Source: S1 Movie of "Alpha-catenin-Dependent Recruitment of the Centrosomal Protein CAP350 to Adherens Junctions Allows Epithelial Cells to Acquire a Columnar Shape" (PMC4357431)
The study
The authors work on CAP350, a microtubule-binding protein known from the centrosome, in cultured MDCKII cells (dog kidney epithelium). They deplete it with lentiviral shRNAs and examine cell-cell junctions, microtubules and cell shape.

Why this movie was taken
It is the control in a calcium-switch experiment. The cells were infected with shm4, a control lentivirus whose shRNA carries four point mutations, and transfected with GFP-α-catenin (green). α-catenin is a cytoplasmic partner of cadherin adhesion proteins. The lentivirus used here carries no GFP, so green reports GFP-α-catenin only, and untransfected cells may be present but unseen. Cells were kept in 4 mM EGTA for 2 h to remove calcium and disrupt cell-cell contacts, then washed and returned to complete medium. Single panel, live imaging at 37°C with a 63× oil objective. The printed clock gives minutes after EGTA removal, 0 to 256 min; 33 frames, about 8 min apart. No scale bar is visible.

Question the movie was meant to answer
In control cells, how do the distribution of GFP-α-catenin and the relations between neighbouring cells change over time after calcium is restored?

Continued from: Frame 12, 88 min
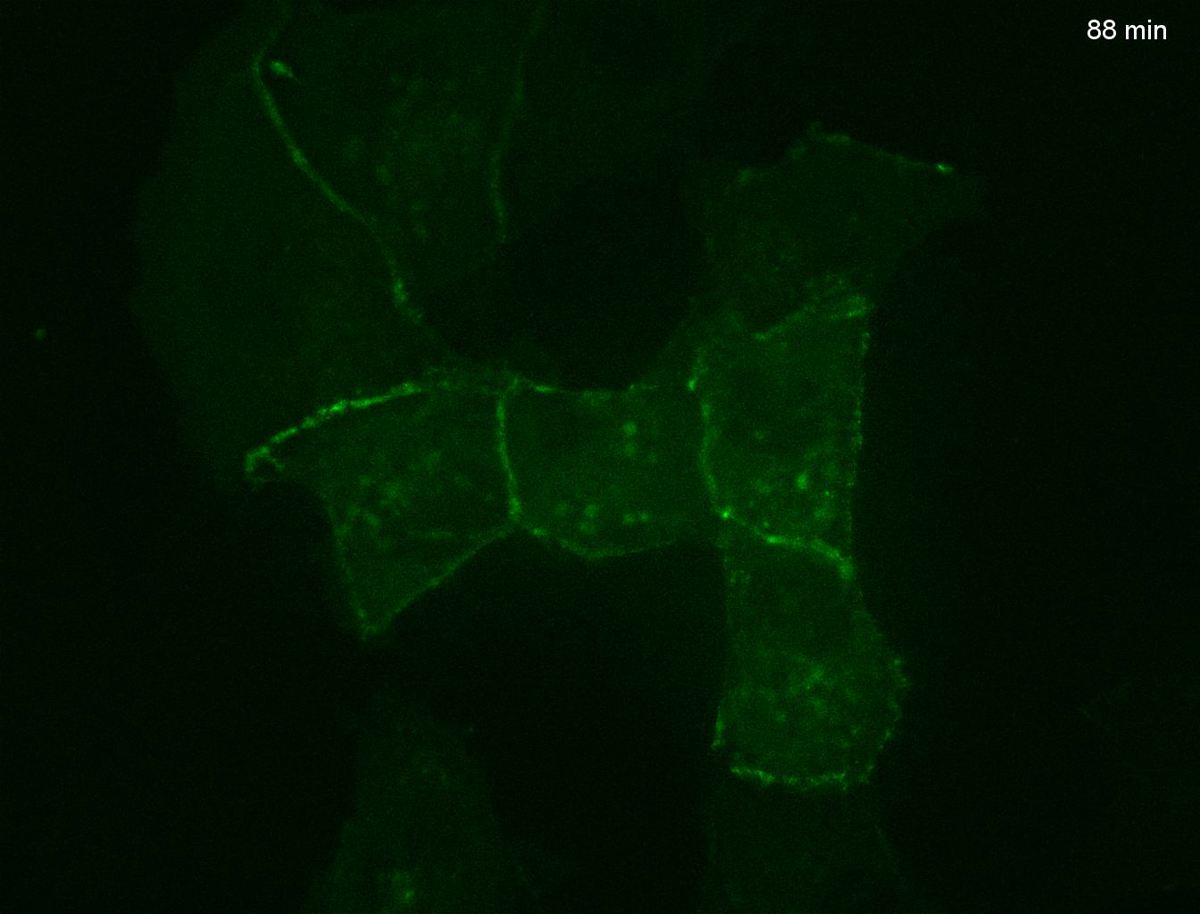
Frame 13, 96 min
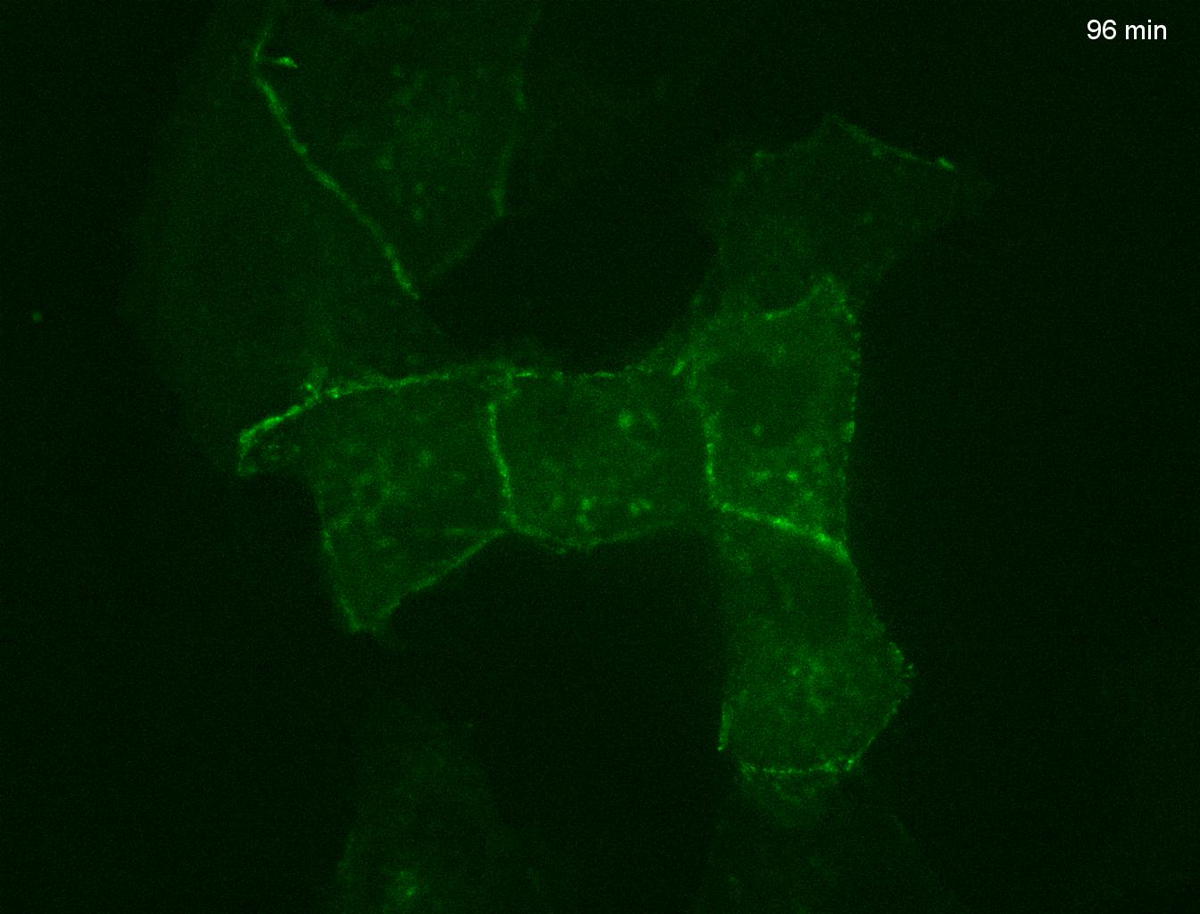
The control cells are extending α-catenin along the middle cell's upper edge while tension straightens older borders. The line between the lower left and upper left cells now runs almost unbroken to the middle cell's corner. The left half of the middle cell's upper edge has carried α-catenin since 48 min, against the upper left cell's tail; short dashes now also fill its right half, which was nearly bare at 72 min, as far as a streak near the right-hand and upper right cells. Faint cytoplasm lies just beyond the right end, so a thin lamella from those neighbours is probably creeping along it and seeding new clusters there; the stretch between seems to face open space.

The upper left pair's border has lost its kink, and the right-hand–lower right border, bent at 88 min, is again a smooth line, consistent with cortical tension rebalancing between corners. Repair is still local: the lower left–middle border is jagged at its upper end, and the upper middle–right-hand border has become more diffuse. At the lower right cell's base, faint punctate signal extends past the junctional line, perhaps a small protrusion overlapping its neighbour. Central puncta persist.

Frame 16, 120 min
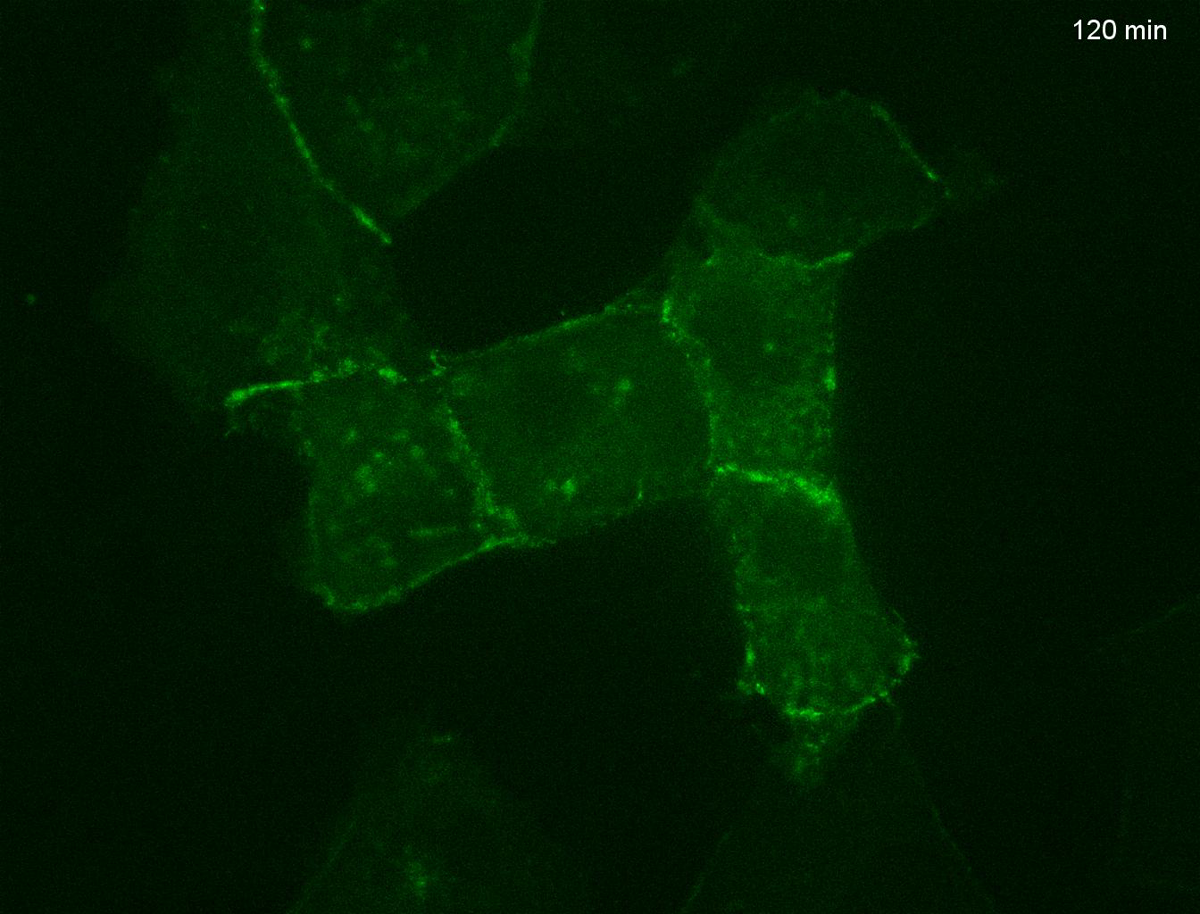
The control cells are rearranging junctions they have already built, so contacts now strengthen and loosen side by side. The middle cell has widened, shifting its border with the lower left cell toward that neighbour. As it moved, this α-catenin line frayed into puncta, spreading into a broad patch at its lower end. The upper left–lower left border is now shorter and more broken toward the middle cell, with puncta scattered into the upper left cell. Sliding membranes probably split clusters or tilt the interfaces; endocytosis is also possible.

By contrast, the right-hand–lower right border dimmed and broke up, then recovered as a thicker, brighter band, suggesting renewed α-catenin recruitment under tension. The right-hand–upper right border has flattened, brightest at its outer end.

The upper left cell has withdrawn its tail from the middle cell's upper edge, yet that edge is now a nearly continuous, straight line facing open space along most of its length. α-Catenin has therefore outlasted part of the visible contact it formed against and extended where no labelled partner lies, probably held by tensed free cortex, unless an unlabelled neighbour took over. Only the right end still has dim neighbouring cytoplasm beyond it.

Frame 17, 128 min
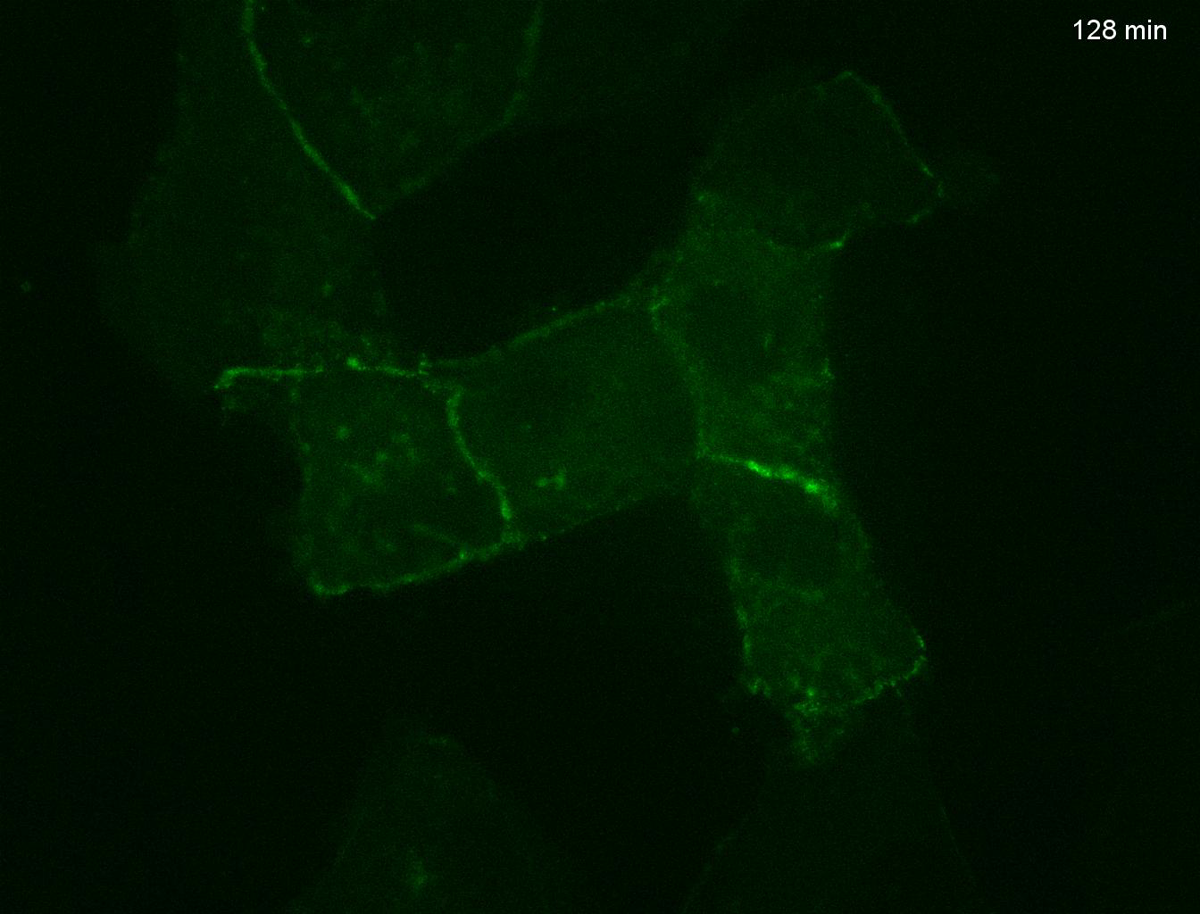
The control cells quickly pull the frayed junctions of 120 min back together. Between the lower left and middle cells, the scattered α-catenin puncta have become one smooth, curved line, and the broad patch at its lower end has narrowed to a compact corner. Along the upper left–lower left border, most stray puncta in the upper left cell have gone and the dashes now nearly reach the middle cell's corner.

Recovery within 8 min suggests that the adhesions were spread over an overlapping or tilted interface, then gathered by actomyosin tension as the membranes stood upright. Large-scale endocytosis, which I raised at 120 min, now seems less likely, though a focus shift could contribute.

The right-hand–lower right border is also thinner, with α-catenin concentrated in bright segments toward its outer end. Consolidation remains local: the lower right cell's basal band has become more punctate, and the right-hand–upper right line has faded except at its outer end. Central puncta are weaker in the middle cell, but the field is dimmer overall.

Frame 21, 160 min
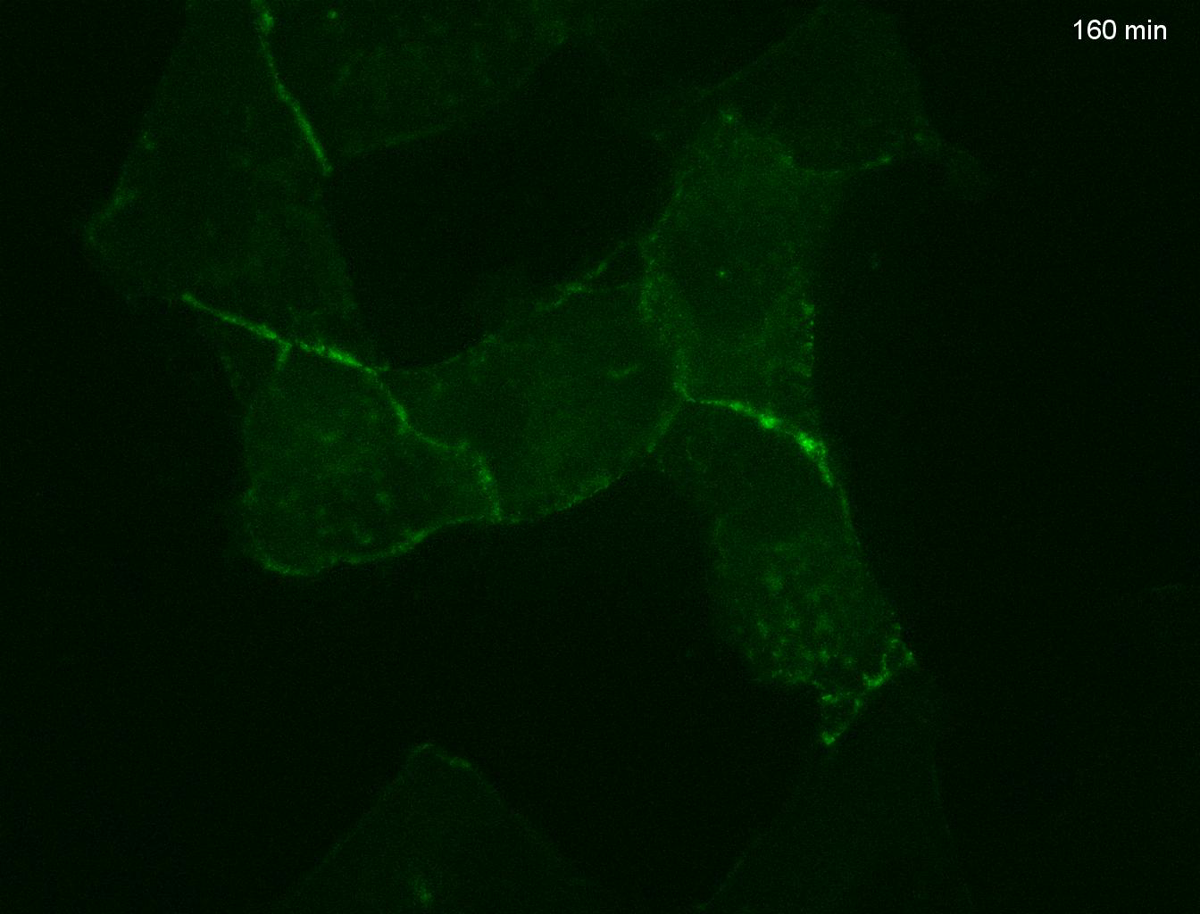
The control cells keep loosening and rebuilding junctions as they shift, suggesting adhesions are reorganised rather than fixed. The upper left–lower left border scattered into puncta around 136 min, then gathered by 160 min into a straight, nearly continuous α-catenin line at a new angle. The lower left–middle border broadened at its lower end around 144 min, then returned as a thin, kinked line, so the recovery at 128 min was one turn of a repeating process. Tilting membranes straightened by actomyosin would fit both cycles.

The middle cell has bulged outward, and α-catenin now marks a short border with the lower right cell. Two lines separate at the right end of its upper edge, supporting an overlapping process from a neighbour there.

The lower right cell has lengthened, and its basal band has become a forked network ending in a taut line. Its inner-margin line has faded as internal puncta became prominent; internalisation is possible, but so is a change in focal level.

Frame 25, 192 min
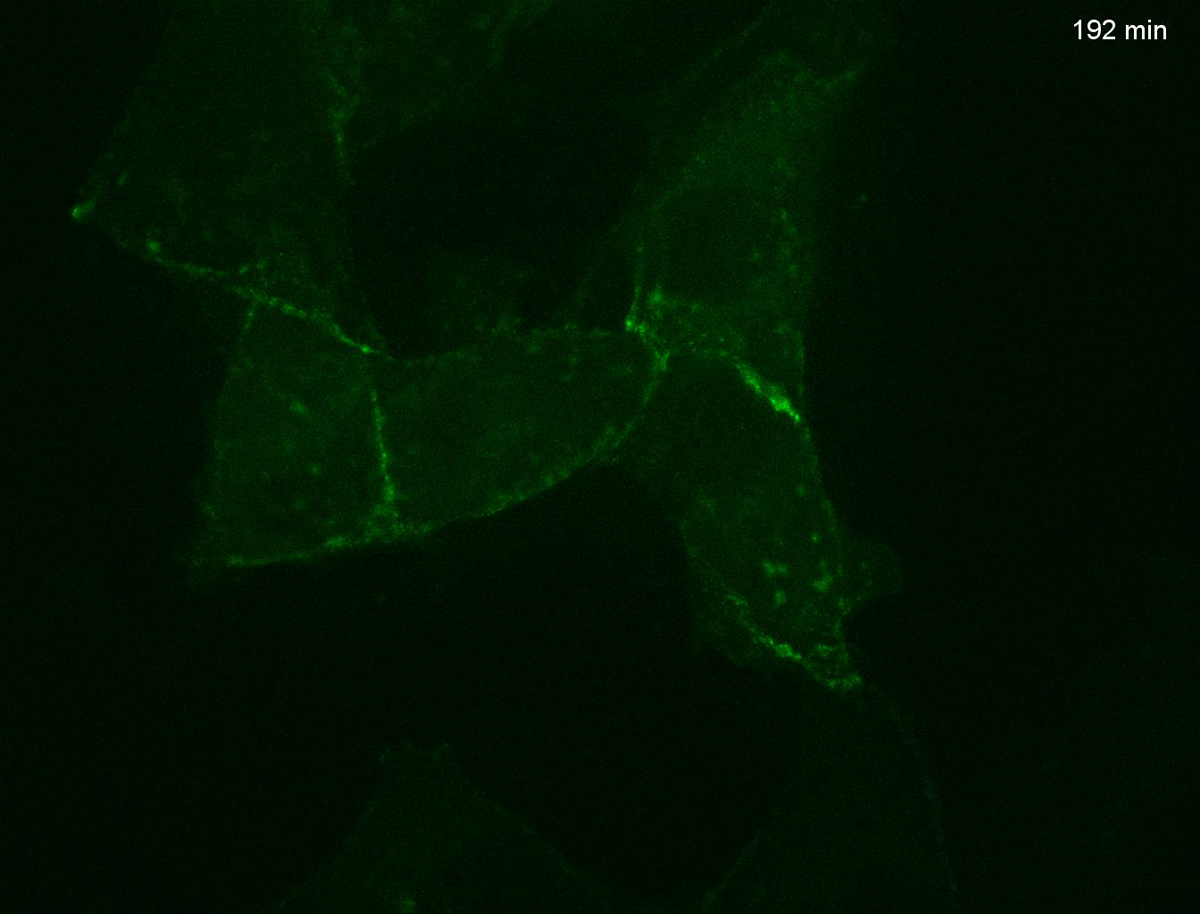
The control cells are now trading contact between neighbours: some borders shrink as others lengthen. The middle–right-hand border has contracted to under half its 160 min length, with bright α-catenin at both ends, while the middle–lower right border below it has grown. Above it, the overlapping process suspected at 160 min has opened into a dim strip of cytoplasm between α-catenin lines, running beside the right-hand cell down to the middle cell's upper edge, as the right-hand cell elongates. In other epithelia, actomyosin shrinks junctions this way early in neighbour exchange, but no exchange is complete here. The nearby right-hand–lower right border stays dense at its outer end, while its inner half has spread into puncta, probably as shifting corners tilt that interface.

The lower left–middle border lost its kink by 168 min, then swung steadily toward the lower left cell. It is now shorter and nearly straight, and the two cells' lower margins form one smooth arc, as expected if tension is transmitted across their junction.

Loosening continues elsewhere: the upper left pair's line has faded into a diffuse, broken one. The lower right cell has drawn in its forked base and extended a small lateral lobe; fewer of its internal puncta stand out, perhaps through turnover or a focus change.

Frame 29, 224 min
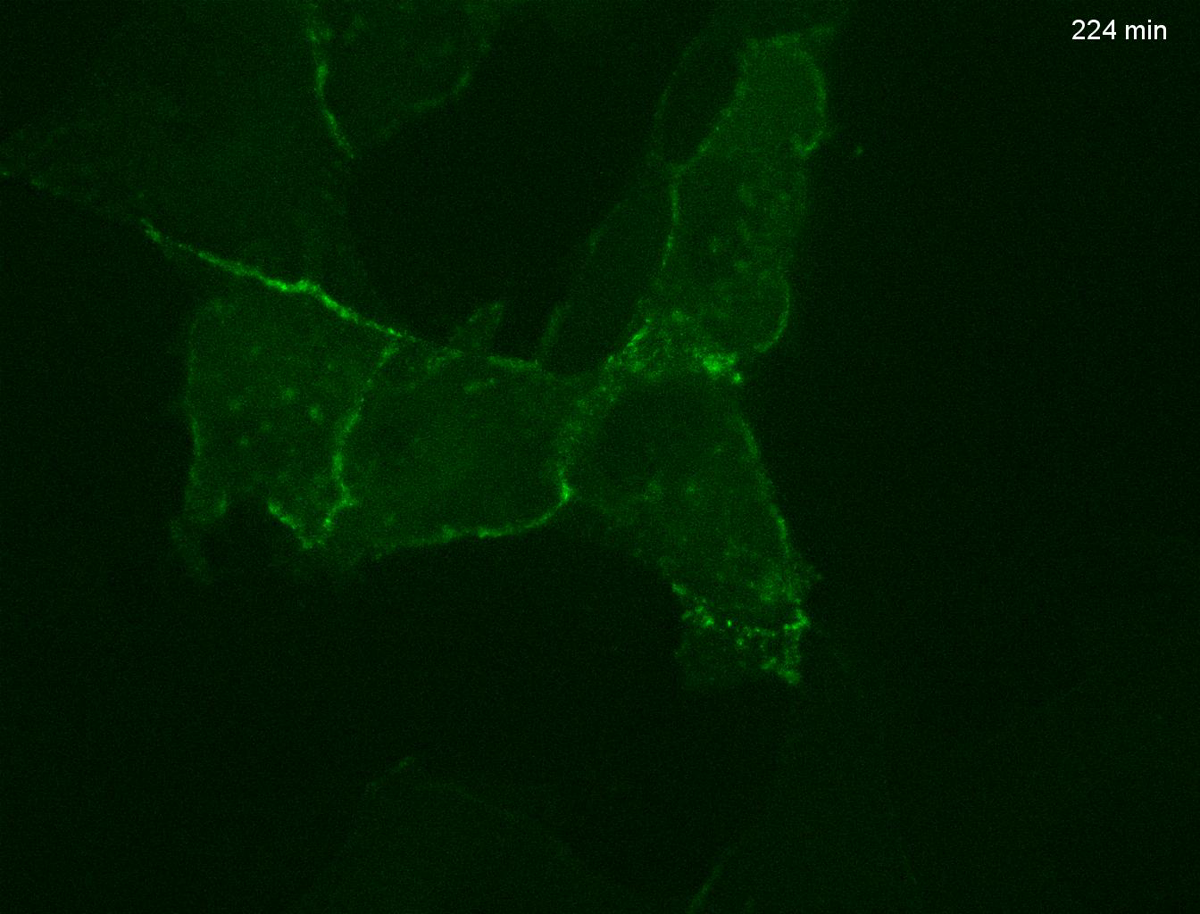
The control cells now pull hard against one another's corners, so junctions strengthen in some places while shapes give way in others. The faded line between the upper left pair has re-formed by 224 min, and the upper left–lower left border has merged into a thick, nearly continuous α-catenin band, so those loosened contacts were recoverable. The smooth arc below the lower left and middle cells has broken: the lower left cell's margin caved into a notch, and its border with the middle cell became curved, probably because local contraction outpaced attachment to the substrate.

The middle–lower right border lengthened as a sharp line until 216 min, then its upper part spread into puncta, leaving a bright lower corner. The right-hand–lower right border has compacted to an outer cluster. A punctate patch still bridges the middle and right-hand cells, so neighbour exchange remains unproven.

Faint cytoplasm bounded by α-catenin lines beside the right-hand cell shows that some apparently open edges do face dim neighbours.

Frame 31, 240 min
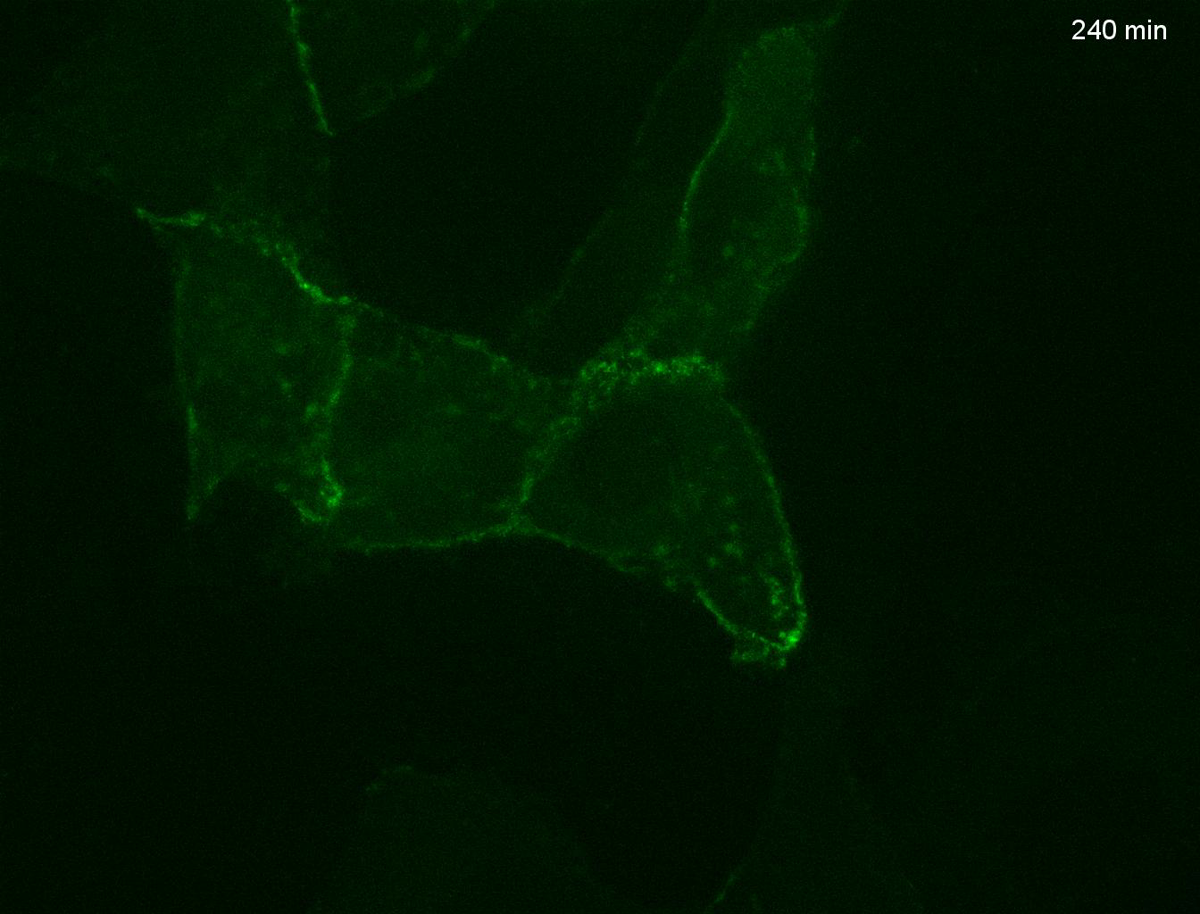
The control cells are gathering some scattered adhesions into firm borders while drawing in loose margins. The punctate patch between the right-hand and lower right cells has condensed into a dense α-catenin band along almost the whole interface. The middle–lower right border, diffuse in its upper part at 224 min, has filled in down to a clear Y-shaped corner. These recoveries fit actomyosin gathering clusters as overlapping membranes straighten.

The lower right cell has pulled its ragged base into a tapered tip with α-catenin along both sides, and the lower left cell's notch is now a smooth arc ending in a fine point. Cortical tension between anchored corners probably shapes both, though weak substrate attachment could contribute.

Other contacts loosen meanwhile: the thick upper left–lower left band became beaded and kinked, and the lower left–middle border straightened at 232 min, then broadened into puncta at its lower end. Strengthening is therefore still local and reversible, and neighbour exchange remains unproven.

